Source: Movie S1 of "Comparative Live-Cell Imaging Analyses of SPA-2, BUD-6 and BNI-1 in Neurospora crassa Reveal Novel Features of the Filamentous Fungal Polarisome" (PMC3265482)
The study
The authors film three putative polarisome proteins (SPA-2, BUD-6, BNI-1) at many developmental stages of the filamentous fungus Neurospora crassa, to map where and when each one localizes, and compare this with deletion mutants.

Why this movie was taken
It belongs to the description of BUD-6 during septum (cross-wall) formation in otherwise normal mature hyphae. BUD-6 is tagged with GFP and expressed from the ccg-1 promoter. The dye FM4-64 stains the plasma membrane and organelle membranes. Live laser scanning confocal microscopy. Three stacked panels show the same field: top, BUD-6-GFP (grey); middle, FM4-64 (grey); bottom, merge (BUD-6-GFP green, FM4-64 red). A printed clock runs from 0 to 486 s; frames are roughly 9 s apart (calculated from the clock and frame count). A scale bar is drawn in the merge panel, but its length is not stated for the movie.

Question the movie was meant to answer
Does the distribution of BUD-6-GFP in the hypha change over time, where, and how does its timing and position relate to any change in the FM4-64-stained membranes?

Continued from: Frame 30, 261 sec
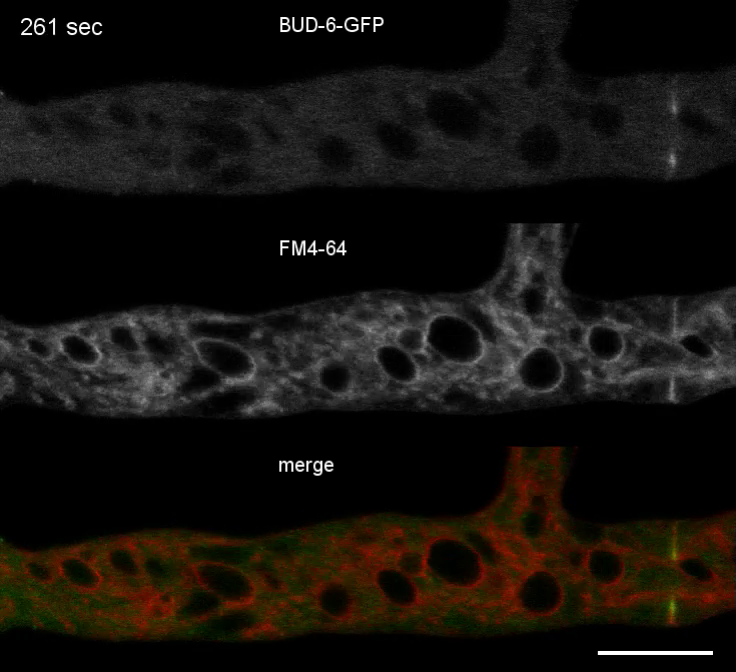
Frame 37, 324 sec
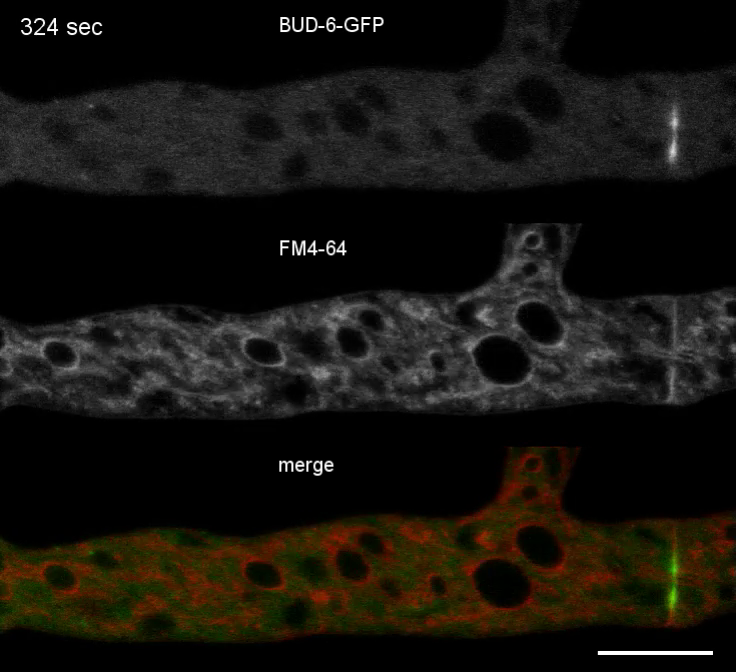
The hypha has nearly closed its septum, constricting steadily: the BUD-6-GFP peaks drew together from about 0.5 to 0.27 of the hyphal width over these 63 s, as fast as in the previous 63 s. The arms now nearly meet in GFP, while the FM4-64-stained lines still leave roughly a quarter of the width without a clear septal line. A thin BUD-6-GFP line already bridged the opening at 270 s, even where a stretched vacuole spanned it. It therefore probably comes from parts of the ring above and below the plane, and the real opening is wider than the GFP gap suggests.

BUD-6 lies along roughly the inner half of the septum. Its total septal signal about doubled, while the cytoplasm brightened by only about a quarter. Further recruitment is therefore likely, although a smaller ring also brings more of itself into the plane.

The opening still carries traffic, as the vacuole at 270 s shows, and membrane strands now converge there. Upstream, the largest vacuole still covers nearly a hyphal width per 9 s. Another large vacuole plausibly turned from trunk into branch between 261 and 279 s, the clearest diversion so far, although whether closure increases it is unknown.

The upstream cortical fleck is no longer distinct, so no second site is established.

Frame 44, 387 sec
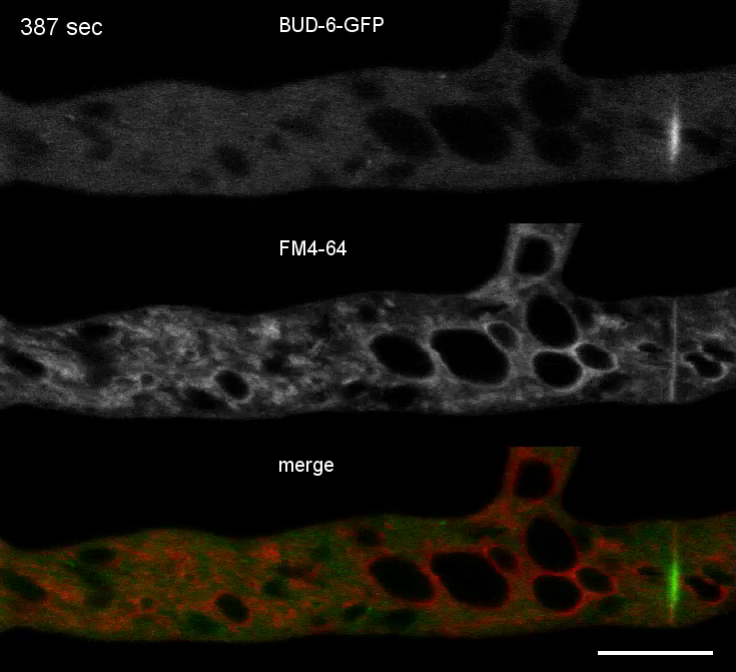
The hypha has drawn its septum in to a small central opening, and BUD-6 now surrounds or spans the centre. The BUD-6-GFP arms were still two peaks at 342, 351 and 360 s, with progressively less dip between them, and became one spindle only at 369 to 378 s. By 387 s it is brightest in the middle and has shortened from about 0.45 to a third of the hyphal width. The FM4-64-stained line looks almost continuous from wall to wall. Constriction has therefore probably reached its end point about four and a half minutes after the first ingrowth, with BUD-6 collected around the pore rim.

The septum is not sealed at least early in this interval. Two large vacuoles pressed up to it at 333 s, the leading one distorted to a point at the BUD-6 gap; by 342 s neither remained upstream and one lay just beyond, as if squeezed through. Since each was far wider than the gap in GFP, the vacuoles deformed and the opening was probably wider than it looks; passage out of plane remains possible. Upstream, large vacuoles still advance about one hyphal width per 9 s, and elongated compartments flank the septum at 387 s. Other vacuoles plausibly turned into the branch, so that outlet probably carries part of the flow, but a shift toward it is unproven.

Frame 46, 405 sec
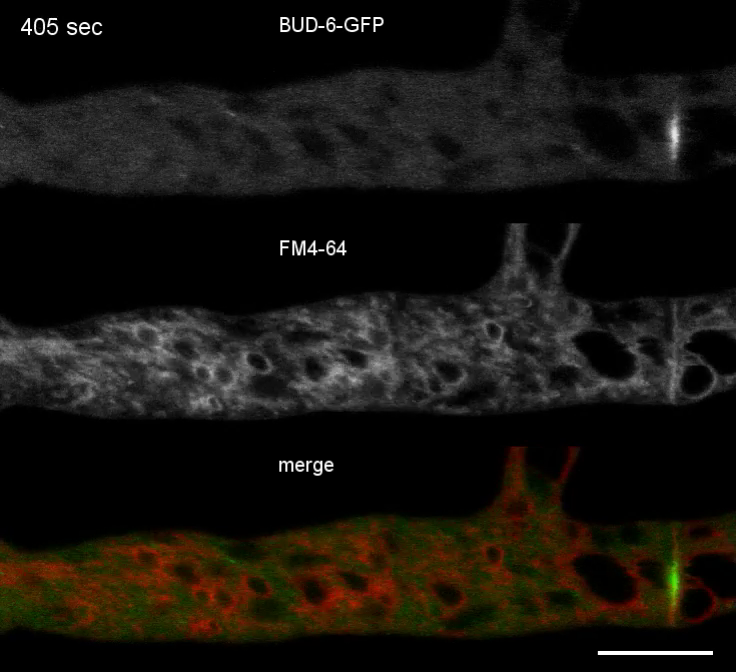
The hypha keeps moving cytoplasm toward and probably through its new septum, while BUD-6 stays held at the septal centre. Its GFP spindle changed little; slight mid-septum brightening and shortening are too small to show further constriction. The FM4-64-stained membrane remains in place on both sides.

Vacuoles suggest that the pore is open. A large one reached the trunk opposite the branch mouth at 396 s; by 405 s two sizeable compartments lay directly against the downstream face, where only small ones were visible before. At the speed of the previous step, about one hyphal width per 9 s, the large vacuole would be just past the septum and the one behind it would now be the vacuole just upstream. By size, however, the vacuole now upstream could equally be the large one itself, slowed to about 0.3 of a width as it neared the septum. Only the first reading requires it to have squeezed through, so passage is plausible but not shown.

Another vacuole at the junction drew out toward the branch at 396 s, and a large GFP-excluding compartment occupied the branch at 405 s, supporting continued diversion. Upstream, membrane-dense cytoplasm with smaller compartments has followed the vacuole-rich stretch.

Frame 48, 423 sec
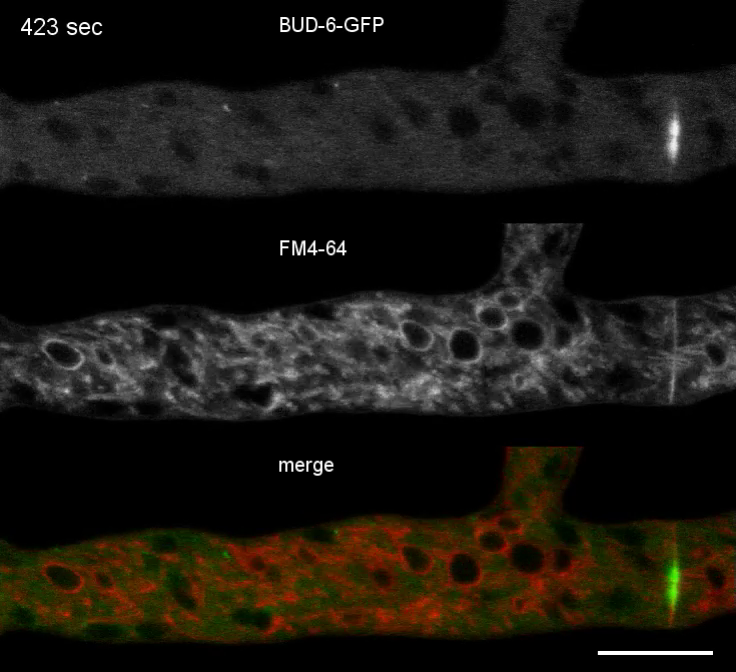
The hypha is probably still forcing cytoplasm through a small septal pore, with BUD-6 held around it. The large vacuole upstream of the septum at 405 s was gone by 414 s, when a similarly large FM4-64-rimmed compartment lay just downstream. It may have squeezed through within 9 s, but the downstream one could also be the large compartment that already lay beyond the septum at 405 s, and out-of-plane movement remains possible. By 423 s, FM4-64-stained strands converge on the septal centre from both sides, as membranes drawn toward an open pore would.

BUD-6-GFP keeps its place and nearly its length but at 414 and 423 s shows a central notch, about a quarter dimmer than the two lobes. That would fit a ring around the pore better than a plug across it, though the notch is near the resolution limit and a small focal shift could reveal it.

Upstream, a vacuole pair advanced about 0.7 of a hyphal width between 414 and 423 s, veering toward the branch mouth. Membrane-dense cytoplasm has replaced the large vacuole in the branch, consistent with continuing diversion. Upstream BUD-6-GFP flecks change position, so they mark no second site.

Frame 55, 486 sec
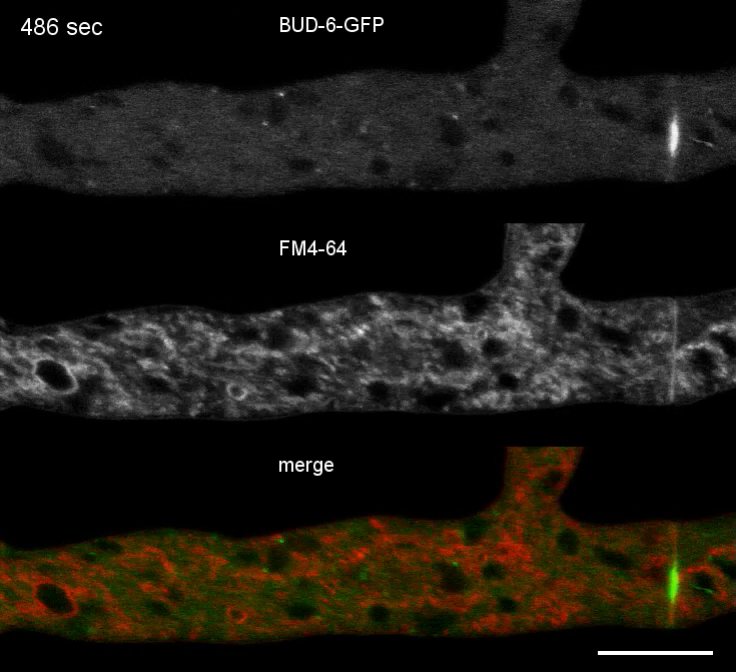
The hypha keeps BUD-6 gathered around the centre of its finished septum, while large vacuoles now stall against it and finer cytoplasm probably still passes. The BUD-6-GFP spindle covers the central third or so of the septum and has hardly shortened since 423 s. Its central notch filled gradually, leaving nearly a single peak by 450 to 468 s, which weakens my argument from the notch for a ring over a plug.

Three vacuoles clustered at the junction at 432 s apparently parted: by 441 s one occupied the branch, and by 450 s another plausible match lay against the septal centre. It was still there at 459 s, and a rimmed vacuole in the corner between septum and lateral wall stayed put from 459 to 477 s. Earlier vacuoles covered a hyphal width or cleared the site within 9 s, so the septum probably now holds back large organelles. Meanwhile, FM4-64-stained strands converge on the centre upstream and membranes fan out from it just downstream, as a central outflow beside sheltered corners would produce. By 486 s the cornered vacuole was gone, with GFP-excluding compartments just downstream, but passage is unproven.

BUD-6-GFP puncta have become more numerous in the trunk. A thin, curved streak beyond the septum, beside a GFP-excluding compartment, could be filament-bound protein drawn out by flow, or a moving particle smeared by scanning.

Overall, BUD-6 marked the cortex before clear ingrowth, then followed the membrane inward.

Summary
The hypha builds a cross-wall while its cytoplasm keeps streaming. At first BUD-6-GFP was dispersed and the lateral membrane smooth, while organelles swept along the trunk and some probably turned into the branch. From 63–81 s, and convincingly by 90–108 s, BUD-6 was held at two facing cortical points just downstream of the branch, as expected for a ring cut in section. An FM4-64-stained tick, probably the first infolding, appeared on the branch side at 108–117 s and opposite at about 144 s. BUD-6 and membrane then moved inward together, the branch side first. The GFP gap was about 0.6 of the hyphal width at 198 s, just over a third at 261 s and a tenth at 324 s; out-of-plane ring makes it look narrower than the real opening. BUD-6 fused into one central spindle at 369–378 s, which persisted to 486 s. From other work, an actomyosin ring constricts with the ingrowing membrane, and ingrowth to completion takes about 5.5 min [PMC4011870], close to the four to four and a half here; neither actin nor BNI-1 was labelled. Streaming probably continued through a small pore, but large vacuoles stalled at the septum from 450 s.

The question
The movie answers clearly that BUD-6-GFP changes distribution: from dispersed (0, 45 s), to paired cortical points (108 s), to converging arms (198–324 s), to the septal centre (378–486 s). BUD-6 precedes detectable membrane ingrowth, by roughly 30–45 s on the branch side and 60–80 s opposite, then concentrates along the inner part of the growing septum, while FM4-64 stains it back to the wall. These leads are approximate because the first spots and tick were near noise. Bleed-through is unlikely to explain them: a very bright FM4-64 body left only a trace in the GFP signal, and the early tick was at least as strong as the GFP beside it. One optical plane cannot prove a complete ring, resolve the pore or show whether BUD-6 is required.

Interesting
1. Large vacuoles deform in the closing septum (270 s) and probably pass it (243–252 s and 333–342 s, fairly likely; 405–414 s, tentative), yet at 450–477 s two stayed against it for 9–18 s. In Neurospora, Woronin bodies are tethered to the cortex instead of the pore, which is thought to keep pores clear for streaming [PMC2694278]. Septation may therefore preserve transport while filtering large organelles. Faster volumetric imaging of photoconverted vacuoles would test passage against out-of-plane movement.

2. BUD-6 stays on the central third of the septum for about two minutes after visible constriction ends. BNI-1 ends on the innermost third and then disappears, whereas the landmark protein BUD-4 remains [PMC4011870]; which of these BUD-6 resembles is not settled here. In the paper's movie of an older, sealed septum, BUD-6 is not concentrated at the plug at first and is recruited later, so its stay here may not be permanent, though injury could matter. FRAP, actin co-labelling and longer, high-resolution imaging would distinguish turnover, ring and plug.

3. BUD-6-GFP puncta appear singly in the trunk from about 297 s and are most numerous at 477–486 s, with a curved streak beyond the septum. They could be vesicle- or actin-associated BUD-6, or aggregates from ccg-1-driven expression; I am unsure. Diffuse GFP fell by more than half by 99 s, then rose about fourfold by the end, so focus, detection or expression changed and may make puncta easier to see. The septal accumulation is not explained by this, since it also grew relative to the cytoplasm. Native-promoter tagging, a soluble GFP control, Lifeact and actin depolymerisation would test this.

